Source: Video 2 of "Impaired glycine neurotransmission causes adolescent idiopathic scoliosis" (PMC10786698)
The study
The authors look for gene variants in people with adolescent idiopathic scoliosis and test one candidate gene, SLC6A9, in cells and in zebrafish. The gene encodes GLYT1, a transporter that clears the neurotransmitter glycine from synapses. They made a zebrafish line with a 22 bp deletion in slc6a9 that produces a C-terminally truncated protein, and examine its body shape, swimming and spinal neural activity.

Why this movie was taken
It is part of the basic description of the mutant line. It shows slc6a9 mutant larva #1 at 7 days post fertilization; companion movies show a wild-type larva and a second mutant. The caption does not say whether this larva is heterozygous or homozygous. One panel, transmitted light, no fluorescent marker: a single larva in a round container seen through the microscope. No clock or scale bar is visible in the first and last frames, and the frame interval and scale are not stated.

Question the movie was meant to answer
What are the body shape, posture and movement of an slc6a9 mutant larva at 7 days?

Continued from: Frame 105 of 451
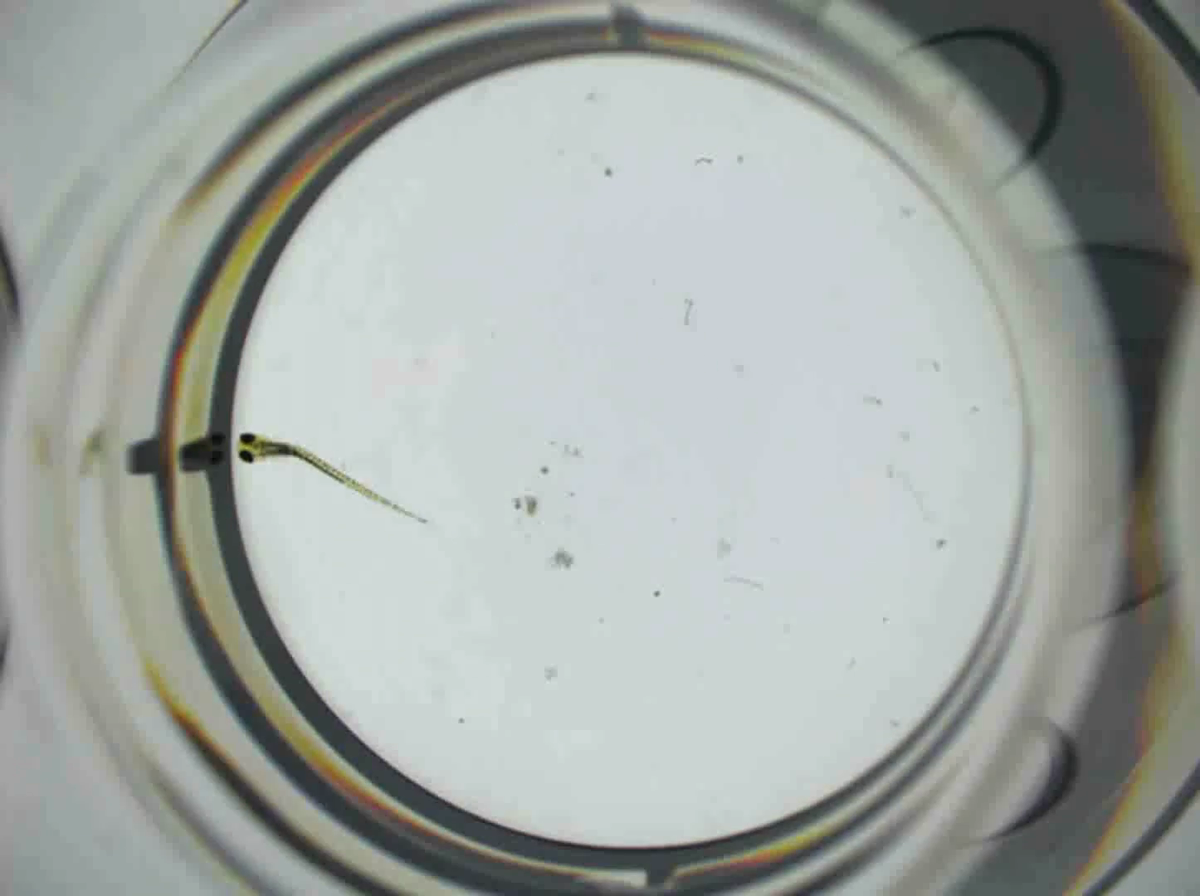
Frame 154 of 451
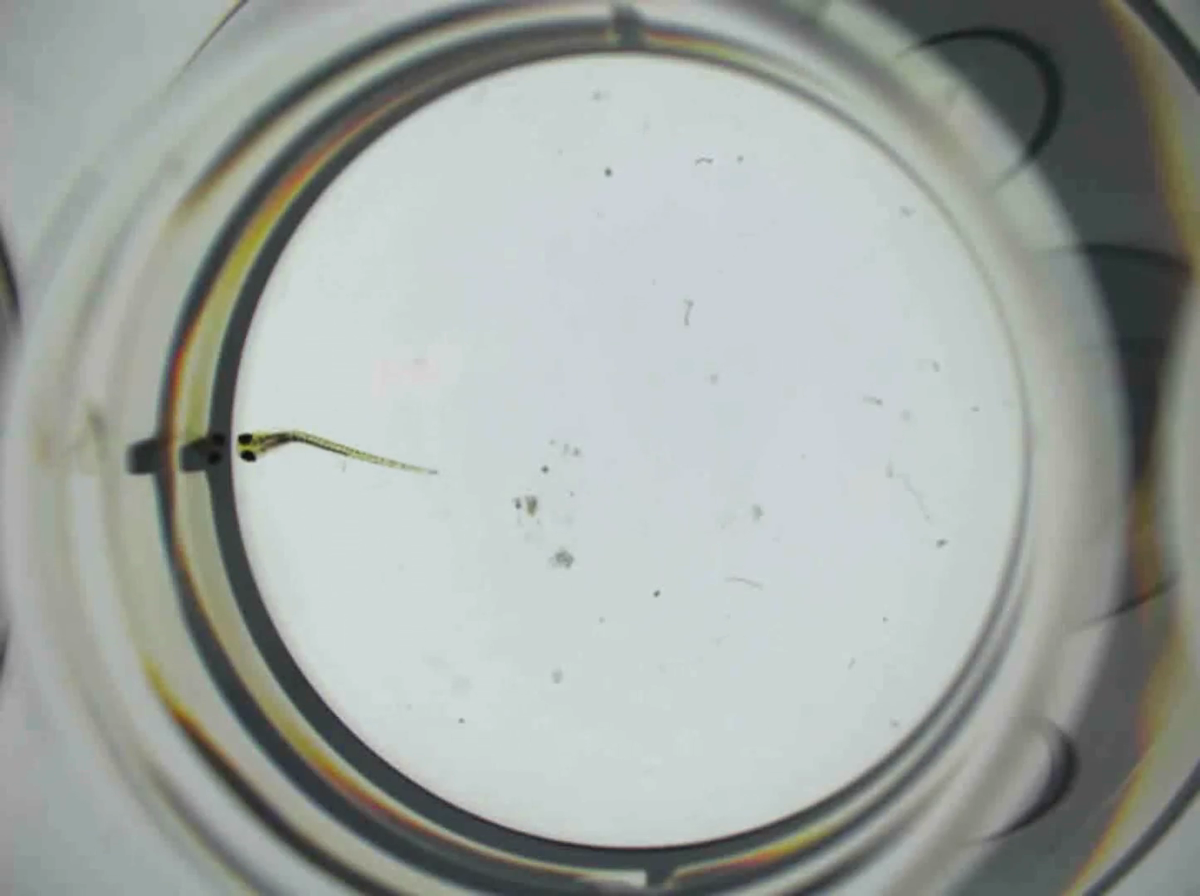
The larva turns about its snout in steps driven by brief tail beats, and it keeps the bend behind its head. Several quick swings come early. The caudal tail smears for one frame in the middle of them and again in a second, stronger beat shortly before halfway, while the head and front trunk stay crisp. The turn then slows to a creep with a sharp tail. The head axis ends about 19° and the tail about 13° further round in the same direction, so this is mainly turning of the whole body. Short axial swims against the wall probably supply most of the force; the later creep, in which the head turns more than the tail, could come from pectoral fins too small to resolve, from changing muscle tone or from water drift.

The bend deepens slightly, from about 25° to 30°, although the head changes its angle to the wall, so wall contact alone becomes a weaker explanation. Sustained uneven axial muscle tone or a mild flexible curvature fits better, and this turn separates neither. The trunk also looks a little broader, so a small roll may add to the apparent angle. Stroke order is not resolved, so left-right glycinergic inhibition remains untested.

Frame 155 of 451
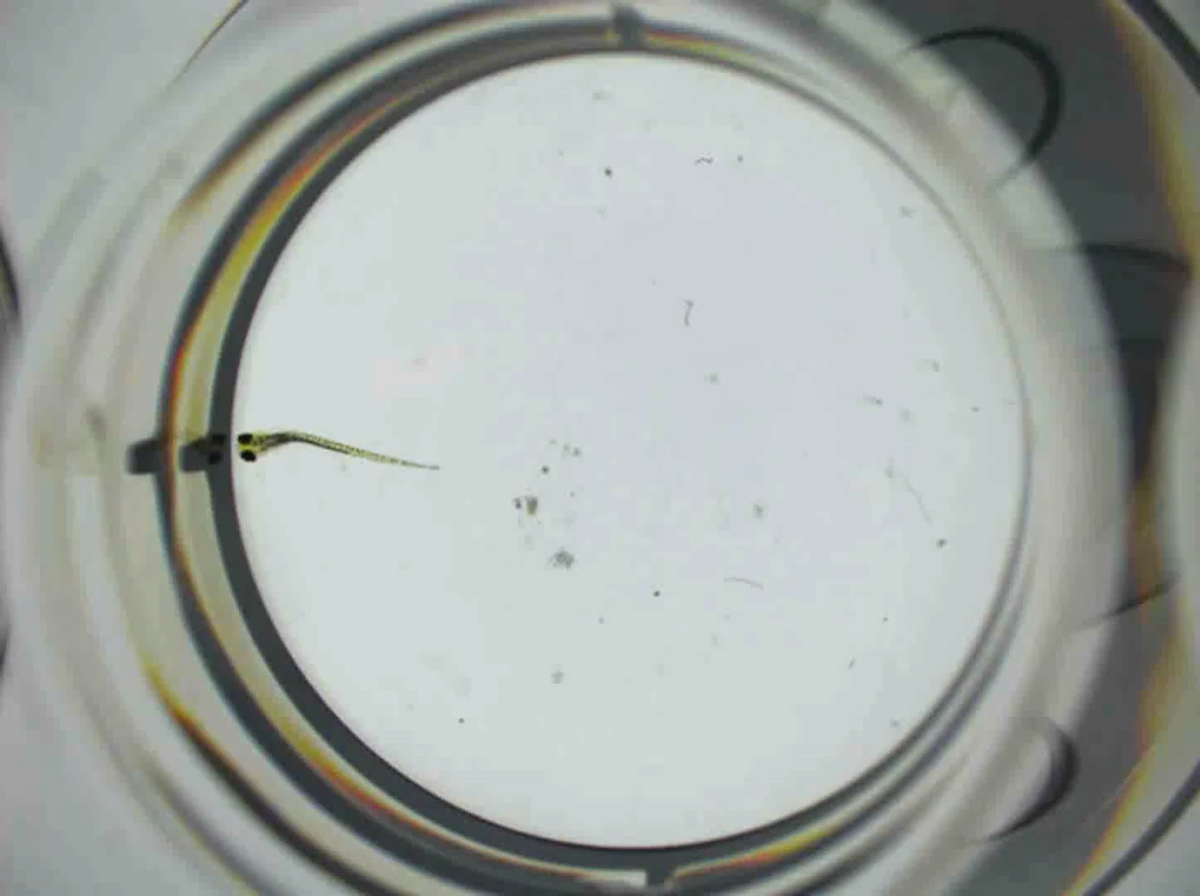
The larva eases its bend very slightly while its head stays put against the wall. The tail swings a little toward the line of the head, by roughly its own thickness at the tip, and stays sharp and gently curved, so no tail beat is visible in this step. Because the eyes and snout do not turn with it, this small step looks more like slight unbending of the trunk than the whole-body pivot described last time. Probably the axial muscle on the two sides has been rebalanced slightly, though a brief beat between exposures, passive recoil or water movement could also shift the tail this far.

The trunk looks darker and its pigment rows less distinct, but the surrounding image texture changes too, so compression rather than a roll may explain that. Most of the bend remains, so uneven muscle tone and mild flexible curvature both stay possible, and one small step says nothing about glycine clearance.

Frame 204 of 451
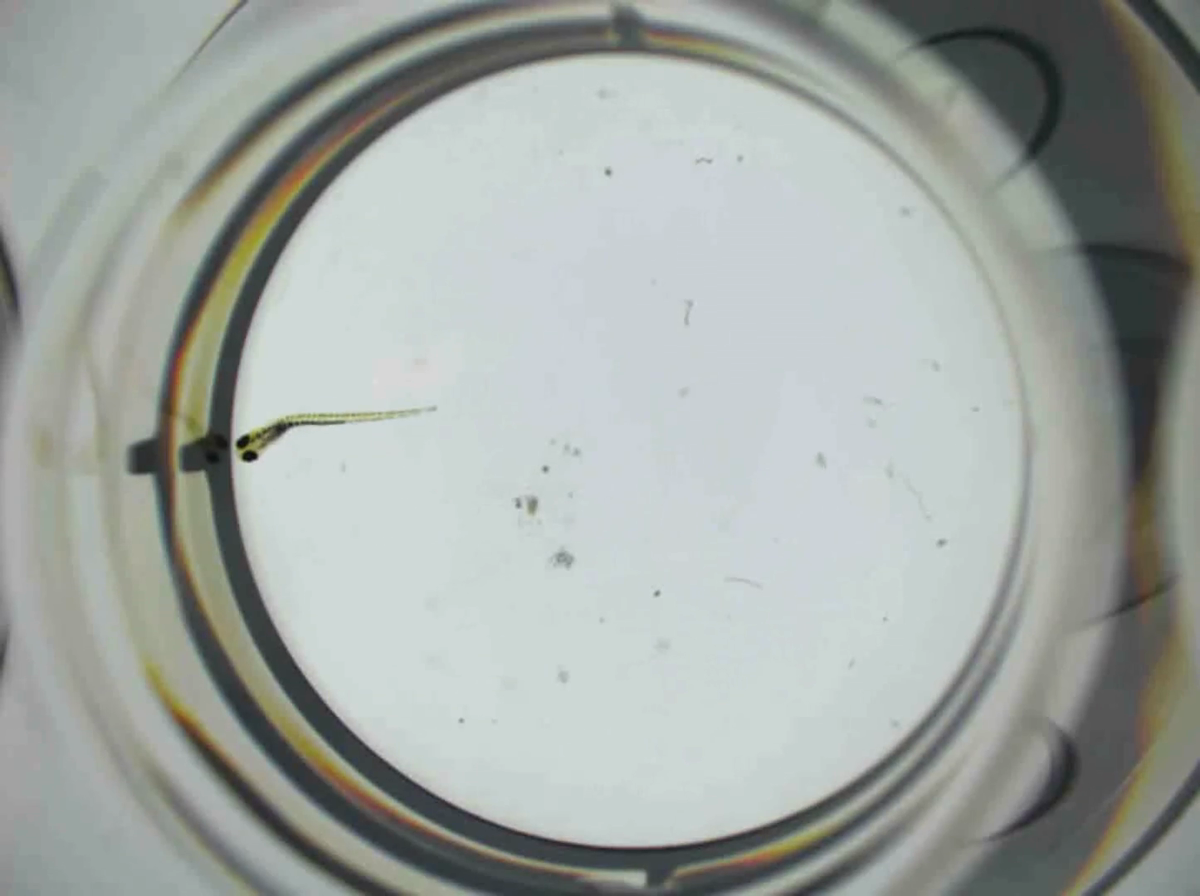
The larva beats its tail repeatedly and turns its whole body about its snout, carrying the bend behind its head with it. The caudal tail smears for one frame at a time in at least three beats early in the interval, with sharp frames between them. The first beats move the body only a few degrees. The last smears much of the tail, and head, trunk and tail swing together by about 6° to 7°. The tail then stays sharp while the body creeps a little further round. Over the whole interval head and tail turn by similar amounts, nearly 20°. Spinal drive to the caudal axial muscle therefore comes in a cluster of brief bouts, and with the snout held at the wall its thrust turns the animal more than it advances it.

The bend stays on the same side, at about 29°, at a new head angle to the wall, which further weakens wall contact as its only cause. That fits sustained uneven axial tone or a mild flexible curvature. The trunk looks broad with a dark stripe along one edge, so a roll may add to the apparent angle. Stroke order is blurred, so left-right glycinergic inhibition remains untested.

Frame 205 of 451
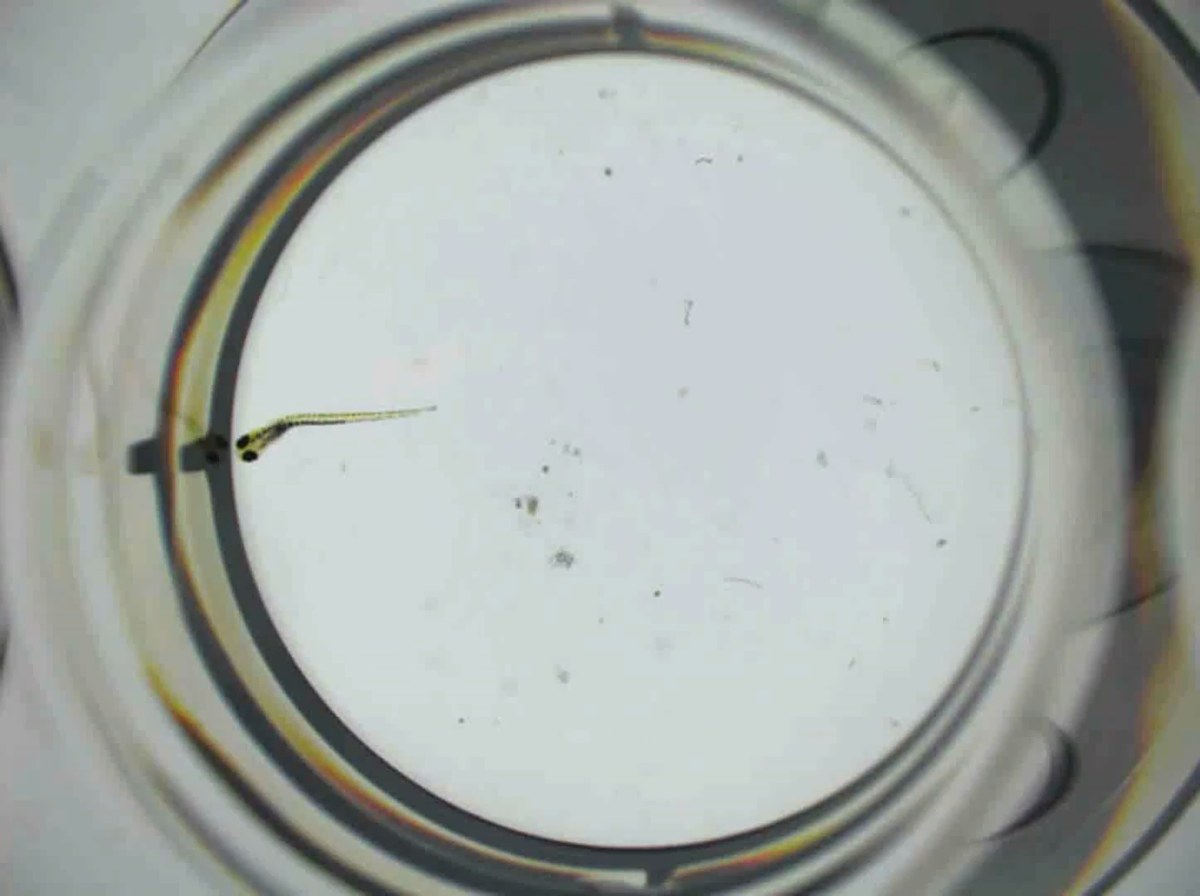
The larva holds its new pose without visible change: the eyes and snout stay in place against the wall, the angle behind the head is the same, and the tail remains sharp and nearly straight out to its tip. The creep that ended the last turn has therefore stopped or become too slow to register in one frame step, and the axial muscle shows no sign of rhythmic swimming drive.

The bend does not recoil after the turn, which fits a posture held by steady, uneven muscle tone or by a mild flexible curvature, though one step cannot tell these apart. The trunk pigment looks slightly crisper, but the background texture also resets, so this is compression and no evidence of another roll. As before, such a brief rest says nothing specific about glycine clearance.

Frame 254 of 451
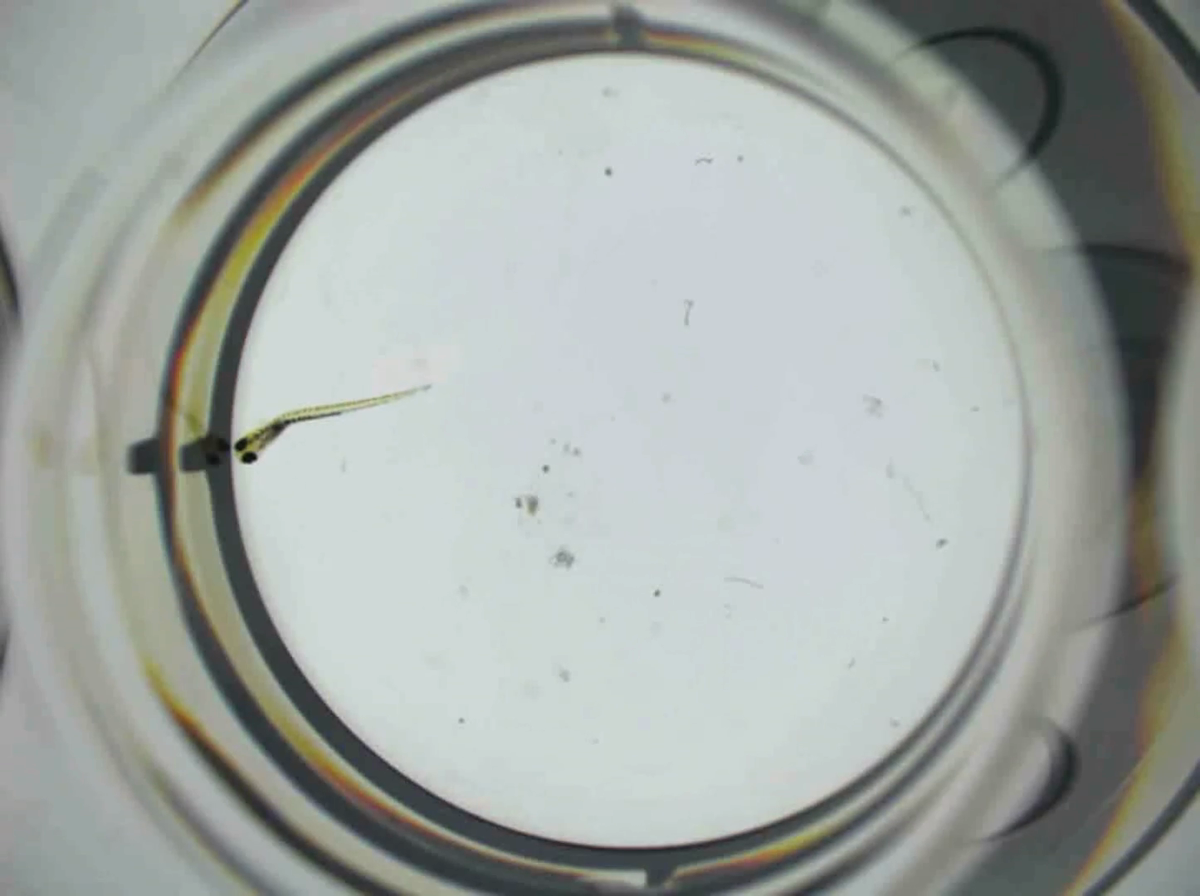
The larva pivots slightly about its snout and otherwise rests, keeping the bend behind its head. Head and tail turn the same way by similar amounts, about 5° and 7°. Most of the head's turn comes in a small quick shift over a few frames early in the interval, when the head also slides slightly along the wall; the rest is a slow creep. The tail stays sharp and nearly straight throughout, so no tail beat is visible, and compared with the cluster of beats before it the spinal circuit is probably quiet. Slight pectoral fin strokes, a very brief missed beat or water drift could each give so small a turn.

The bend changes by only about a degree, which is within what can be measured here, and it keeps its side. Such steadiness through a long rest fits sustained uneven axial muscle tone or a mild flexible curvature. With no visible tail beats, left-right glycinergic inhibition is again untested.

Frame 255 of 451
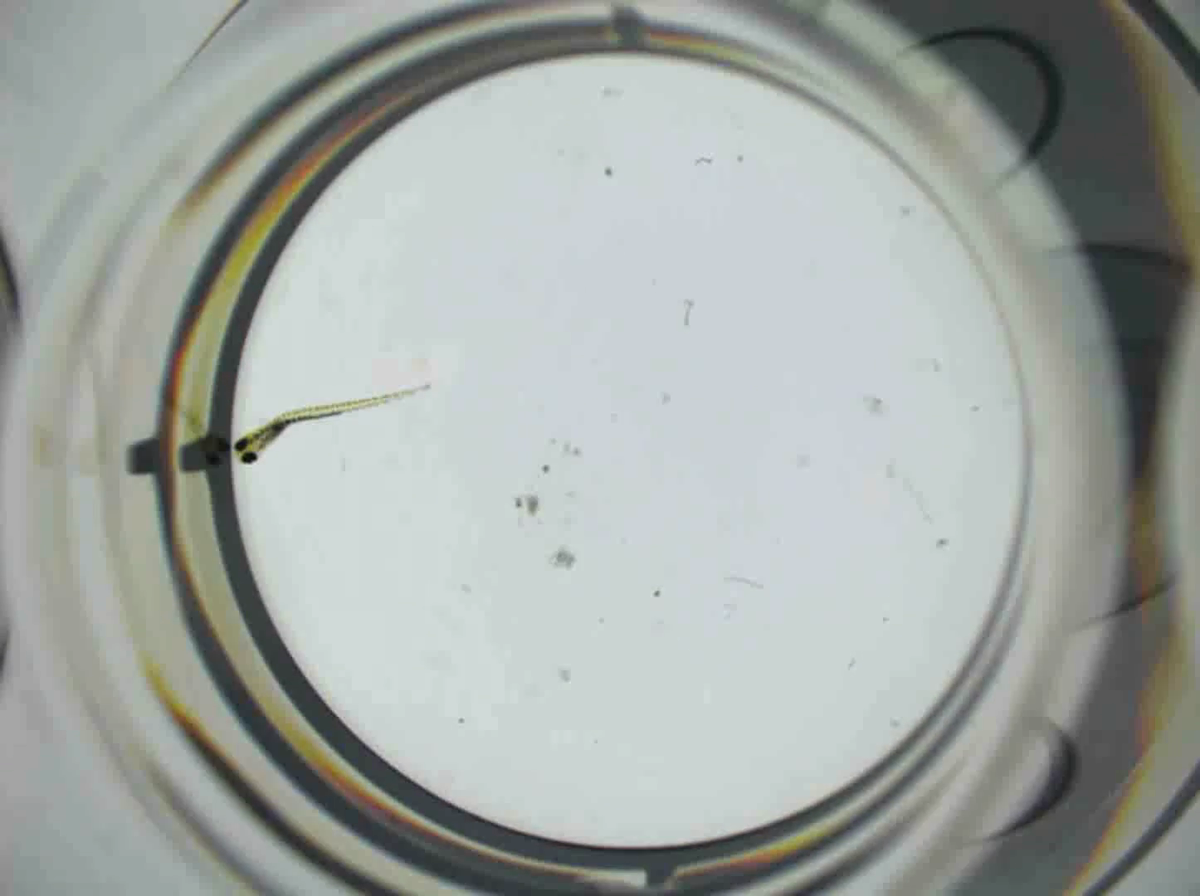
The larva holds its bend without visible change. Its eyes and snout stay in place against the wall, the angle behind the head is the same, and the tail remains nearly straight to its tip, with no blur that would mark rhythmic swimming drive. The slow creep described last time has stopped or become too gradual to register in one frame step.

The bend neither deepens nor relaxes. This fits either steady, uneven axial muscle tone or a mild flexible curvature near its resting shape, and one step cannot separate them. The beaded look along the trunk and tail appears as the background texture also resets, so it is compression and not newly visible muscle segments or a roll. This brief stillness says nothing specific about glycine clearance.

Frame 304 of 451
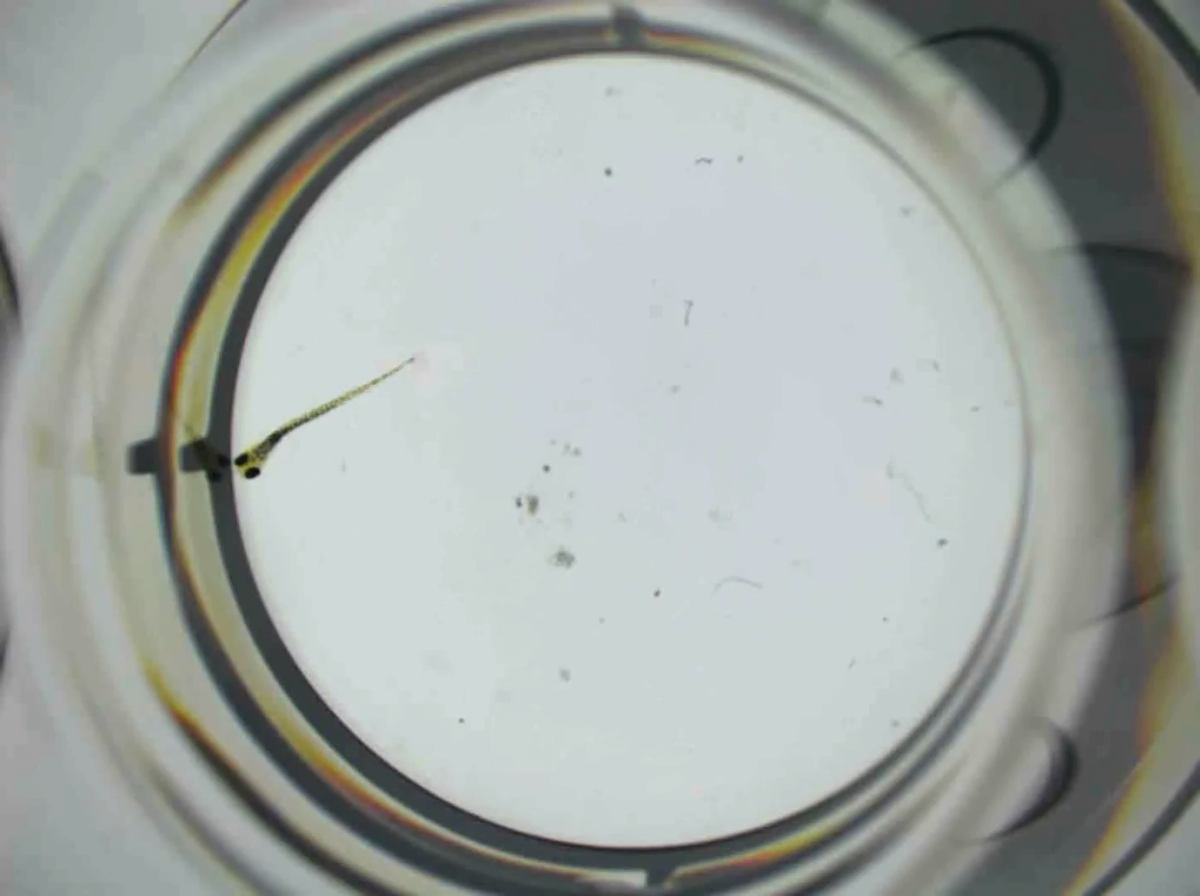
The larva ends a long rest with a tail-beating bout that makes its bend shallower. For most of the interval head and tail creep together by only a few degrees. Near the end the head slides along the wall in small quick steps, and the caudal tail then smears in two successive frames while the head stays crisp. Across those beats the trunk and tail swing about 7° toward the line of the head and the head slides further. The angle behind the head falls from about 24° to 17°, so the body is straighter but still clearly bent. Spinal drive to the tail has therefore resumed, and the bend eases with it, as after the first beats.

The trunk also narrows and its dark stripe moves from one edge toward the midline, as if the larva has rolled back toward upright during the bout. Part of the resting bend may therefore have been dorsoventral curvature seen in a tilted body, besides any uneven left-right muscle tone. Shallowing during active swimming argues against a large fixed lateral curve; a mild one remains possible. The strokes are blurred, so glycinergic alternation is still untested.

